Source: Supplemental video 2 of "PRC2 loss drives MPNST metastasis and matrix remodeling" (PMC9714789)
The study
The authors use CRISPR/Cas9 to delete Eed or Suz12, two core subunits of the histone methyltransferase complex PRC2, in mouse malignant peripheral nerve sheath tumor (MPNST) cell lines, and compare them with matched control cells that received a nontargeting guide RNA (NT, PRC2 intact).

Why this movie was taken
To watch live how the cells behave on a collagen matrix. NC1 cells (from an Nf1/Cdkn2a-deleted mouse tumor) were plated at low density on rat tail collagen I, left for about 18 h, then filmed by phase contrast (10x objective) every 5 min for 20 h. There is no fluorescent marker. Three panels are side by side without labels; they are probably NT, ΔEed and ΔSuz12 from left to right, as in the paper's figure, but this order is not confirmed. The text cites Videos 1 and 2 together and does not say how they differ. No clock or scale bar is visible in the frames seen.

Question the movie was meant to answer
How do the cells move and interact with each other and with the collagen over time, and does this differ between the panels?

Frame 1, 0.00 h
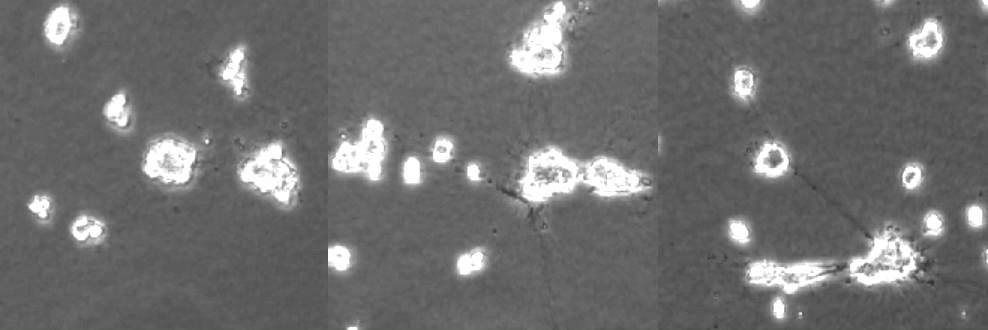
These are mouse MPNST cells, Schwann-lineage tumor cells lacking Nf1 and Cdkn2a, so Ras signaling is high and a major cell-cycle brake is gone. PRC2 normally places H3K27me3 on chromatin to keep developmental genes silent. Deleting Eed or Suz12 removes that repression, and the experiment asks whether this changes how the cells handle collagen I. Cells generally grip collagen through integrins and pull with actomyosin; in other systems, this traction bundles fibers into tracts that carry force and guide migration.

After about 18 h on the matrix, cells in all three panels sit as rounded, strongly refractile singles and compact clumps, so few have spread. In the left panel, probably NT, the clumps are separate and the matrix around them looks nearly featureless. In the middle panel, two clumps touch through a narrow bridge, and a dark strand runs from one toward a small neighboring cell. In the right panel, a spiky aggregate lies at the end of a straight line leading to a distant rounded cell, and elongated cells stretch toward it. These lines are probably tensed collagen, though thin cell protrusions could look similar. The presumed PRC2-deficient cells may therefore already be pulling harder, but one frame cannot show force, and local density differs between fields.

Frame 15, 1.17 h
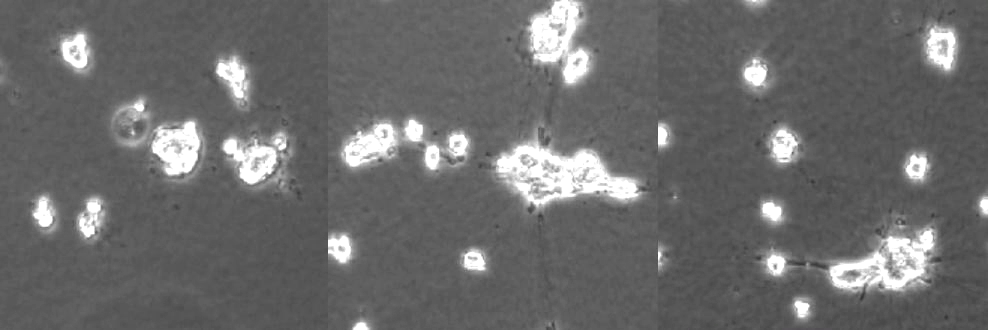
The presumed PRC2-deficient cells are gathering along the lines, while the left-panel clumps reshape without joining. In the middle panel, the small neighbor stretches along the dark strand and enters the clump by about 0.6 h. The two bridged clumps then consolidate into one elongated mass, and a tract between it and the upper clump darkens. In the right panel, elongated cells shorten toward the spiky aggregate, leaving one rounded cell at the far end of a strand. Actomyosin pulling on shared fibers, plus cell–cell adhesion, probably drives this.

The right panel's diagonal line fades almost completely by 0.42 h while its distant cell barely moves, fitting either slackened collagen or a withdrawn protrusion. The middle panel's long lower line ends at no cell in view, but the wider view of the same field shows cells just beyond the edge along its course. It may therefore be collagen tensed between two groups, and long thin protrusions are not excluded.

The left clumps push out and pull back rounded cells, so they are motile but make no visible tracts. One cell beside a clump swells into a pale ghost by 1.0 h, probably lytic death; a single case says nothing about genotype.

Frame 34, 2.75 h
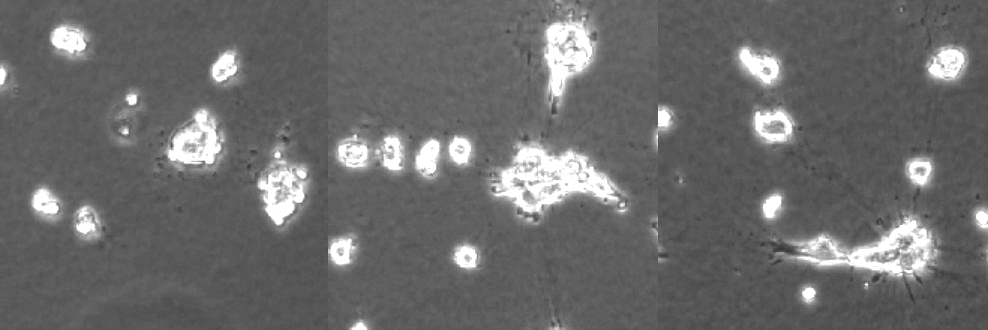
The presumed PRC2-deficient aggregates are now using the lines as tracks. In the right panel, the distant rounded cell stretches along its strand by 1.42 h, moves inward and joins the aggregate by 2.0 h. An arm of elongated cells then extends back out along the same axis, and fine radial lines multiply around the mass. The diagonal line toward an upper cell also returns from about 2.0 h, which favors collagen being tensed, slackened and tensed again over a withdrawn protrusion. In the middle panel, the upper clump takes in its neighbor and sends a process down the tract toward the main mass. Integrin grip and actomyosin pulling probably align the fibers, which then guide the cells.

Gathering is not universal, though: the middle panel's side cluster loosens into four separate cells, away from visible tracts.

The left-panel clumps still stay apart. One absorbs its flanking cells by 1.42 h and shifts, with only short, speckled matrix disturbance nearby. The ghost cell keeps fading, supporting lytic death.

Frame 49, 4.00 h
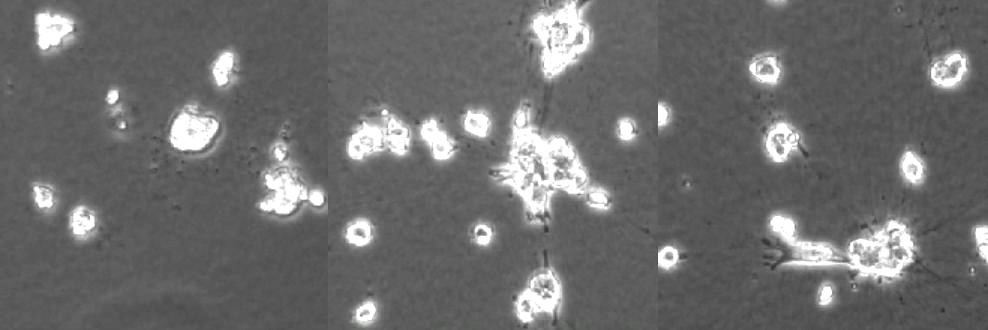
The presumed PRC2-deficient cells keep recruiting along strands. In the middle panel, a spindle-shaped cell enters along a diagonal line at about 3.2 h and reaches the main mass by 4.0 h. The mass withdraws its long arm and sends processes along the vertical axis instead, and a strand now joins it to a clump arriving from below. Part of that approach is drift shared by the field. The upper clump retracts its process by 4.0 h without merging, so a tract permits joining but does not ensure it. Opposing pull or a lost grip could explain this.

In the right panel, the aggregate rounds up while its arm thins at the junction but stays attached, and a nearby single reaches the arm's tip. Radial lines persist, suggesting sustained tension on collagen.

Off the tracts, the middle side cells repeatedly touch and separate, so contact alone does not gather them. The left clumps still make no tracts: one bulges, then compacts to a smooth outline, probably through adhesion and cortical tension, while another pushes out rounded cells.

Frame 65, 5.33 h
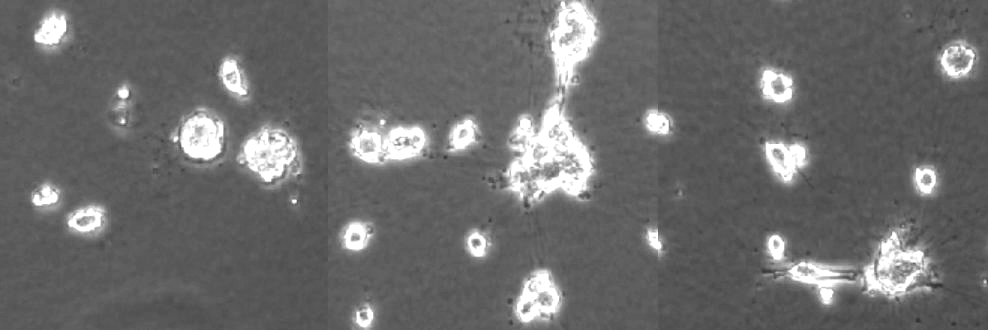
Tension along a shared axis shows itself when a link fails. In the right panel, the arm cell loses its grip on the aggregate between 4.25 and 4.42 h and shortens abruptly toward its forked, anchored far end, while the aggregate rounds up. This fits release of actomyosin pull, though active retraction would look similar. Over the next hour the cell slowly sends paired processes back along the same axis, almost reaching the aggregate, so aligned collagen probably persists as a guide.

In the middle panel, a cell elongates up the tract from the main mass, the upper clump extends a process to meet it by 4.92 h, and a cellular bridge joins them by 5.33 h. The earlier retraction was therefore only a pause. The lower clump stays separate, and the side cells still regroup without visible tracts.

The left panel's lateral clump draws in its outlying cells, compacts and moves toward its neighbor. Presumed NT clumps can therefore approach each other, but without visible tracts or contact so far.

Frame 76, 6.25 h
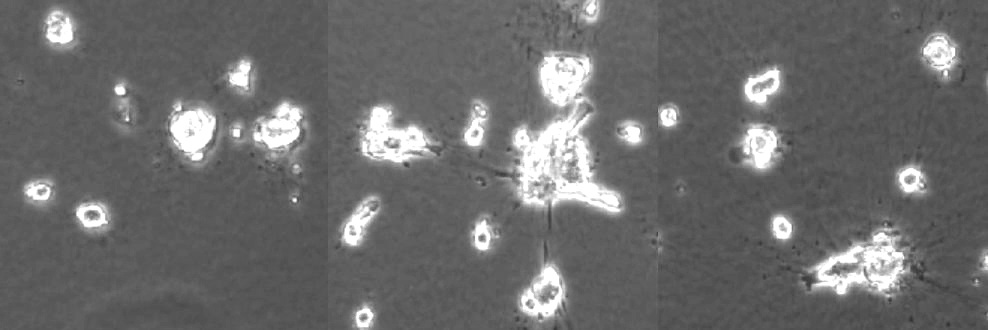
Pull on shared tracts is now drawing separate aggregates together in the presumed PRC2-deficient panels. In the right panel, the arm cell re-engages the aggregate by 5.50 h. Its trailing end then lets go, leaving a dark strand behind, and it shortens inward by 5.67 h. By 6.25 h it has widened into a wedge gripping the matrix along the same axis, so joining was followed by renewed spreading.

In the middle panel, the bridge thickens and shortens as the upper clump moves toward the main mass, trailing lined, speckled matrix. This fits actomyosin hauling on cells and collagen together. By 6.25 h the bridge seems to loosen from the clump. The strand to the lower clump darkens, probably under rising tension. The side cluster, previously off the tracts, compacts and points a process along a new strand toward the main mass, suggesting alignment is reaching farther.

The left panel's two clumps stop approaching and part slightly. A small rounded cell now lies between them, but no tract forms.

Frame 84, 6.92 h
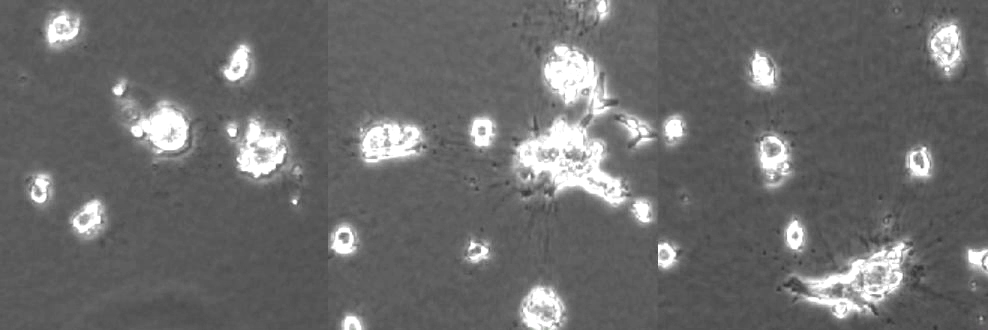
Loss of grip now relaxes two of the middle panel's tracts. Between 6.67 and 6.83 h the main mass draws its lower edge upward, leaving short dark bristles, and the strands to the lower clump and side cluster fade almost together. Both end near that edge, so local detachment and slackened collagen explain this better than two separate cell retractions. The lower clump had already rounded, and the side cluster draws in its process and compacts along the old axis. By contrast, a rounded single and cells at the upper bridge spread into thin, branched shapes, while another single approaches the mass's remaining arm.

In the right panel, the aggregate extends at both ends into a spindle while keeping its radial lines, probably pulling along one tensed axis.

In the left panel, peripheral cells on one clump shift clockwise together, suggesting it turns as a weakly anchored unit, though cells crawling around it could look similar. By 6.83 h its leading lobe touches the remains of the dead ghost cell. Its neighbor roughens and moves away; still no tract forms.

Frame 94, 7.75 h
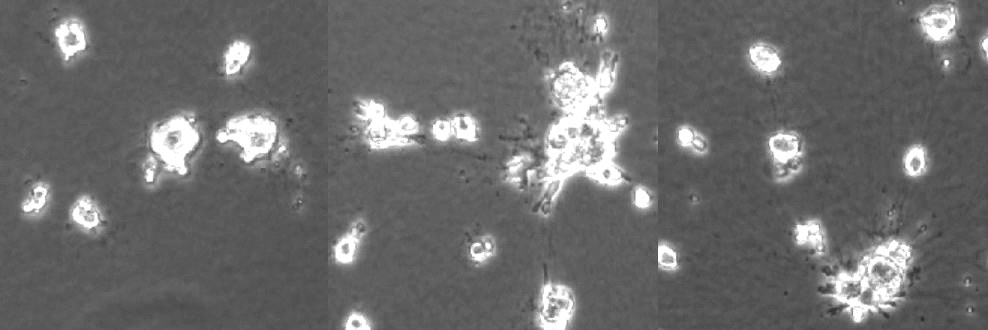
Repeated cycles of grip, pull and release are now packing the presumed PRC2-deficient cells together. In the middle panel, the main mass and upper clump reach toward each other and join by 7.17 h. The link narrows by 7.58 h, but they are in broad contact again by 7.75 h, so the loosening seen at 6.25 h did not stop the approach.

The mass also fans dark-tipped processes toward the side cluster and their strand darkens, reversing the earlier slackening. Between 7.50 and 7.58 h that edge snaps back, stranding a cell and dark stubs. Probably, actomyosin tension there exceeded adhesion. The strand to the lower clump returns too, and this clump narrows along it by 7.75 h. One side-cluster cell leaves to pair with a single.

In the right panel, the spindle draws in its long end and becomes a compact aggregate with spikes all round, probably redistributing pull from one axis to many.

One left clump collects the dead ghost cell's remains, draws them in by about 7.3 h and carries them counterclockwise around its margin by 7.75 h, opposite to its earlier turn. Adhesion to the corpse is enough to explain this; engulfment is not shown. The other clump bulges toward its neighbor, still without tracts.

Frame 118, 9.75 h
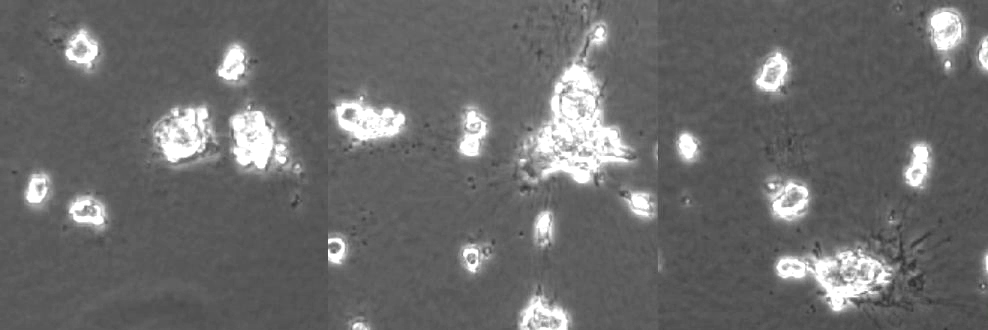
The presumed PRC2-deficient aggregates leave altered matrix behind as they move, the clearest sign so far that the lines are not just protrusions. In the right panel, the aggregate climbs briefly along its upper spikes by about 8.4 h, then from 9.08 h draws off its far side, baring a field of dark, crossing strands. These are probably bundled collagen, although retraction fibers may contribute. It moves toward a single that has elongated, turned toward it and touches it by 9.75 h, so recruitment is mutual. A small cluster higher up also leaves a speckled patch as it moves toward the aggregate.

In the middle panel, the mass takes back its stranded cell and fans out again. As it retracts between 8.08 and 8.42 h, one forked process on the lower strand breaks away as a separate spindle-shaped cell, so a failed grip can shed cells. That cell later nears the mass again, then separates. The mass and upper clump merge into one body, which spreads at its base by 9.75 h and reaches the upper single.

One left clump joins the single above it between 8.42 and 8.67 h, then lets go by 8.75 h. The other clump keeps carrying the dead cell's remains around its margin. The two clumps nearly meet at 9.42 h through a pale, rounded body, perhaps that debris, then part without tracts.

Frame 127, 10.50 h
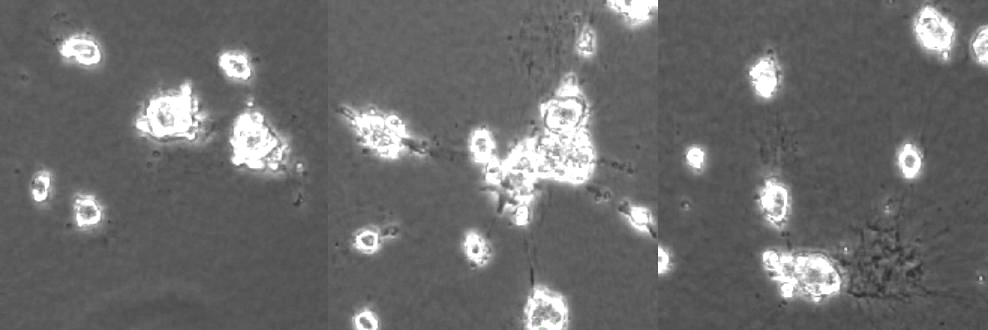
The presumed PRC2-deficient aggregates add neighbors on one side while losing grip on the other. In the middle panel, the mass sends a forked, dark-tipped process toward a cell pair by 10.00 h and meets its lower cell by about 10.25 h; that cell is drawn into the edge by 10.50 h, with its partner alongside. The spindle-shaped cell on the lower strand shortens, climbs and joins, so its earlier separation was temporary. The side cluster also turns spiky and points a process along a darkened line toward the mass. Meanwhile the upper single loses its link by 10.17 h, and between 10.33 and 10.50 h the mass's opposite edge retracts, leaving dark stubs. Unbalanced traction probably broke the weaker adhesions.

In the right panel, the aggregate absorbs its touching single and shifts off more of the strand field. The bared strands now look tangled rather than radial, fitting collagen bundles that slacken but persist. A small cluster elongates toward the aggregate.

Left-panel clumps reshape and stay apart, still without tracts.

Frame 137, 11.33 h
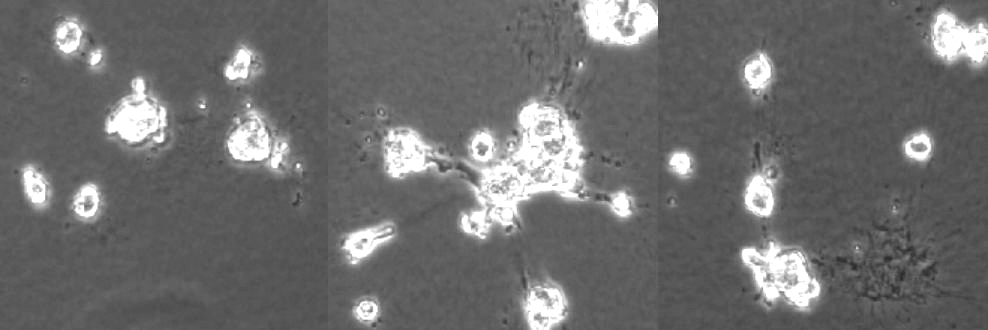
The presumed PRC2-deficient cells in the middle panel are now reaching toward each other from both ends of shared tracts. The side cluster drops its far process by 10.75 h, rounds up and shifts inward, while the mass builds a broad, dark-edged process to meet it; their tips nearly touch by 11.33 h. Pulling from both sides probably keeps the intervening collagen aligned. A fine process reaches the single below the mass, which is drawn in by about 11.2 h. Another cell grows a club-shaped process toward the mass by 10.75 h, and a faint line appears ahead of it only afterward, so the cell may be helping build its track. The mass also extends an arm to a single on its recently retracted side, so that loss of grip was reversible. A large new aggregate has meanwhile come in from above and takes up the upper single by about 11.2 h, giving the mass another possible partner on that side.

In the right panel, the aggregate keeps leaving its strand field, which persists, and the small cluster nears it. Two upper clusters join.

The left clumps part and compact, still without tracts.

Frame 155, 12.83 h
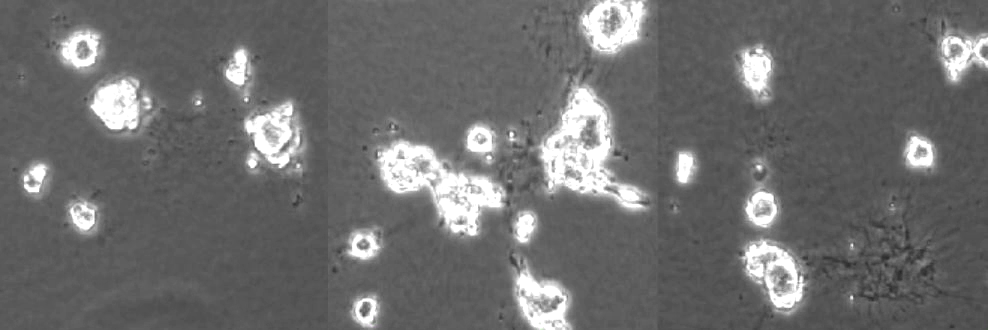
Opposing pulls have now torn the middle panel's main mass in two, so these aggregates can divide as well as merge. The mass and side cluster touch from about 11.9 h, part again by 12.42 h with dark processes still spanning the gap, and regain contact by 12.75 h. Meanwhile the mass's middle thins into a bridge that gives way between 12.75 and 12.83 h, within minutes of that renewed contact. One half stays broadly joined to the side cluster; the other draws back toward its upper strands. This slow stretch and quick separation suggests that traction to either side overcame cell–cell adhesion. The lower clump had also stretched a process up its strand toward the mass, a third direction of pull. A rounded cell, probably shed from the mass, lies by the lower strand, and the bared matrix is speckled. The club-shaped cell rounds up by 12.08 h, so its track did not secure recruitment.

In the right panel, the aggregate reaches a dark-tipped process back into its vacated strand field from about 12.2 h, then withdraws it and compacts by 12.83 h, so the old strands can still be gripped. The small cluster stays separate.

The left clumps move apart, exposing a faint speckled patch: presumed NT cells also disturb collagen locally, but without aligned tracts.

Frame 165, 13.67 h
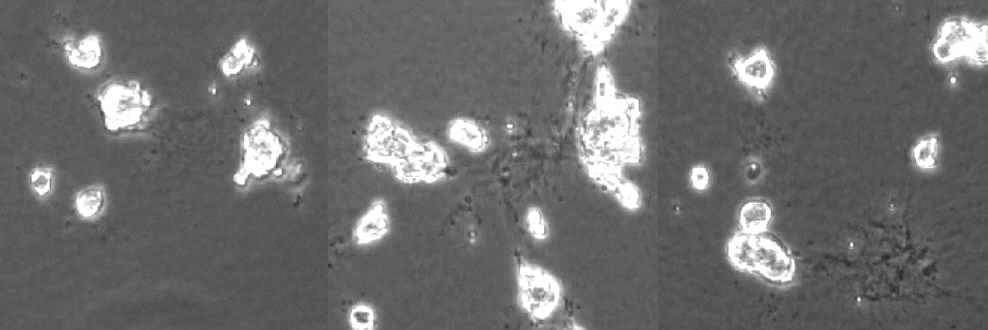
The torn halves in the middle panel are now pulling apart toward separate partners. The half joined to the side cluster stretches back toward the speckled gap, thinning by 13.50 h to a taper with a dark, branching tip, then recoils by 13.67 h into a compact body. Slow thinning followed by fast shortening again fits actomyosin tension exceeding a weak hold, and the bared matrix keeps dark specks and faint strands. The other half moves away from the gap, taking up its side arm as that arm shortens. It also grows a narrow peak toward the upper aggregate, which points a tip back by 13.67 h; dark lines run beside the narrowing gap, probably collagen under shared pull. The lower clump withdraws its process and compacts, while the former club-shaped cell re-elongates toward the side cluster's mass.

In the right panel, the small cluster finally contacts the aggregate, while the strand field persists without cells on it.

The left clumps stay apart. A pale patch beside one could be a flattened or dying cell; no aligned tracts form.

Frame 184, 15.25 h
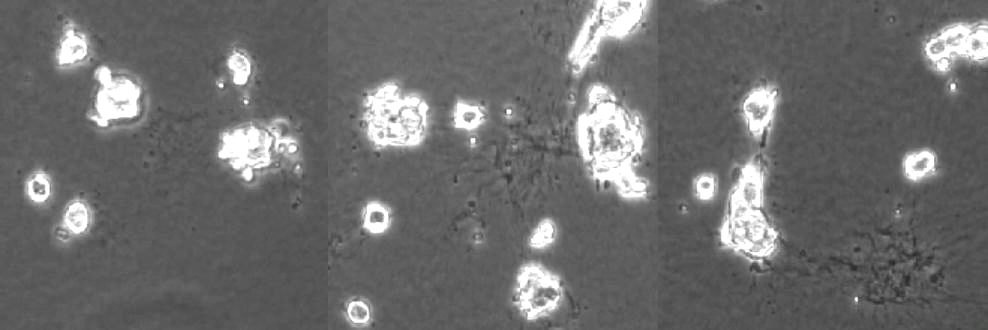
The right panel's presumed PRC2-deficient aggregates now reach for each other across matrix that cells crossed earlier. The small cluster integrates into the aggregate, which narrows from about 14.75 h into a wedge aimed at the upper cluster. That cluster elongates downward from 14.50 h, growing dark-tipped processes that nearly meet the wedge by 15.25 h. Mutual traction through the intervening collagen, probably aligned by earlier pulling, could orient both, though soluble cues are possible. The vacated strand field persists.

In the middle panel, the torn half nearer the upper aggregate makes a short-lived link: its peak and the aggregate's tip meet at about 14.0 h and break apart between 14.08 and 14.17 h, after which the peak shortens. This sudden release again fits a weak contact under opposing pull. The half's arm thins almost to separation, then rejoins by 15.00 h. The side-cluster half stops stretching more gradually and is round by about 14.75 h, consistent with cortical tension and cell–cell adhesion once opposing pull is lost. The upper aggregate then sends a long, tapered process along the dark lines, without regaining contact by 15.25 h. Dark strands still mark the gap.

The left clumps reshape apart, without tracts. Small round bodies collect beside one, and a pale, thin-edged sheet shows briefly at its margin at 14.75 h. A dying cell, blebbing or transient spreading would all fit.

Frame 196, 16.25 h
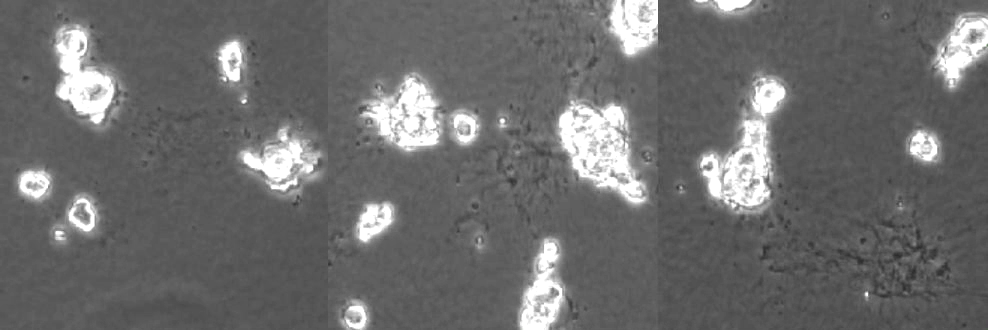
Reaching across shared matrix succeeds in one presumed PRC2-deficient panel and fails in the other. In the right panel, the upper cluster gives up its processes and rounds by 15.58 h, so the aggregate does the closing: its wedge keeps lengthening, touches the cluster from about 15.75 h, is firmly joined by 15.92 h and widens into a thick neck by 16.25 h. Its base lets go of the old strand field, withdrawing a brief side process, and a lobe now touches the lateral single, which stayed rounded throughout. Recruitment therefore need not be mutual.

In the middle panel, the upper aggregate's process nearly meets the torn half, then shortens between 15.75 and 16.08 h as the aggregate leaves. Dark lines and specks remain, so aligned matrix again does not secure joining. The side-cluster half grows spikes on its outer side, and the lower clump and its neighboring single join into a column.

One left clump gains a cell by contact; the other moves away, still without aligned tracts.

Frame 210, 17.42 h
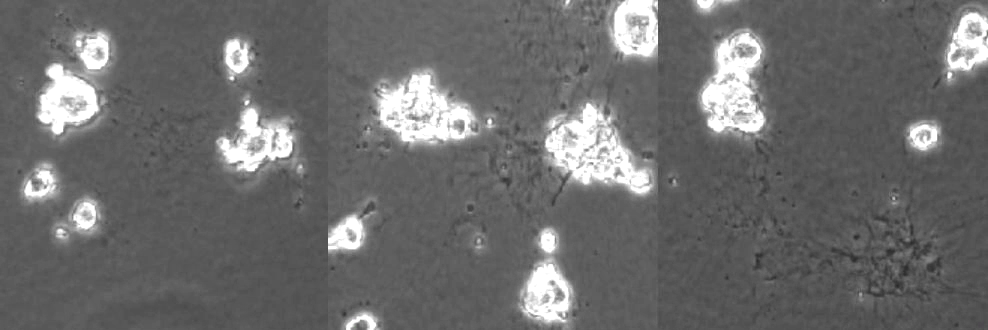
The right panel's presumed PRC2-deficient aggregate turns its new contact into a merger by hauling itself toward its partner. The neck first thins to a narrow strand at 16.33 to 16.42 h, so the link nearly fails. It then thickens while the aggregate rounds and its base lifts off, and by 17.42 h the neck has shortened into a broad junction that forms a two-lobed body. Actomyosin pull through cell–cell junctions, with rear release, would explain this. The cluster moves ahead in the same direction, so it may be helping to lead. The lateral single is folded into the flank by about 17.00 h. Dark specks mark the path, and the old strand field persists without cells.

In the middle panel, the side-cluster half takes in its adjacent rounded cell after repeated touching. The other half extends a straight, dark process toward the single above the lower clump. That single had left its column by 16.42 h, so their joining was brief.

The left clump's cell gain reverses by 16.33 h, but the two touch again at 16.58 h and from about 17.1 h stay close against each other. Contact there is repeatedly lost and regained at short range, and still no aligned tracts form.

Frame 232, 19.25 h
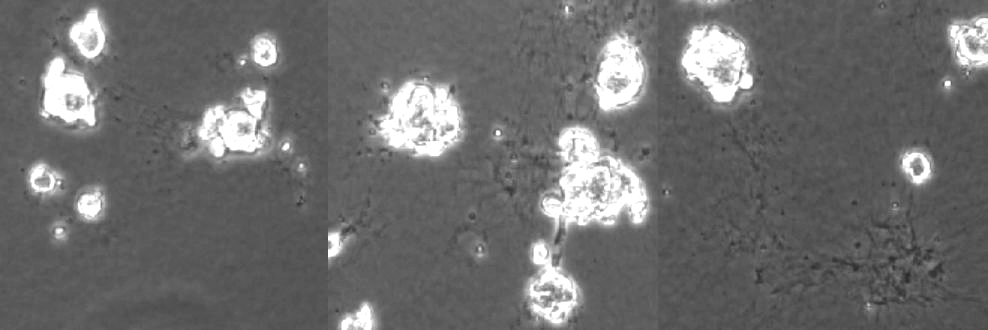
The middle panel's presumed PRC2-deficient mass completes a link by growing a process across open matrix. The straight process lengthens steadily, reaches the single by about 18.1 h, passes it and meets the lower clump by about 19.1 h. Its thickness and growth from the mass favor a cell process over bare collagen, although a finer line ahead of it at 18.92 h could be tensed fiber. The mass meanwhile shifts toward the clump, probably hauled by actomyosin, and the displaced single touches the clump again.

The mass also sends up a peak by 18.33 h that rounds into a lobe. The upper aggregate returns, pointing a tip at it from 18.67 h, without contact. The side-cluster half draws in its spikes and rounds.

In the right panel, the two lobes fuse into one compact body by 18.33 h, consistent with strong cell–cell adhesion. This body also joins another cluster above it broadly from about 18.0 h, but they separate by 18.58 h. Even a wide contact can therefore fail. A trailing tip then retracts, while the empty strand field persists.

One left clump fuses with its neighbor for more than an hour, from about 17.6 h, before the neighbor stretches away by about 19.1 h; the other briefly spreads a thin, fringed margin. Presumed NT cells can thus hold a contact too, though still without aligned tracts.

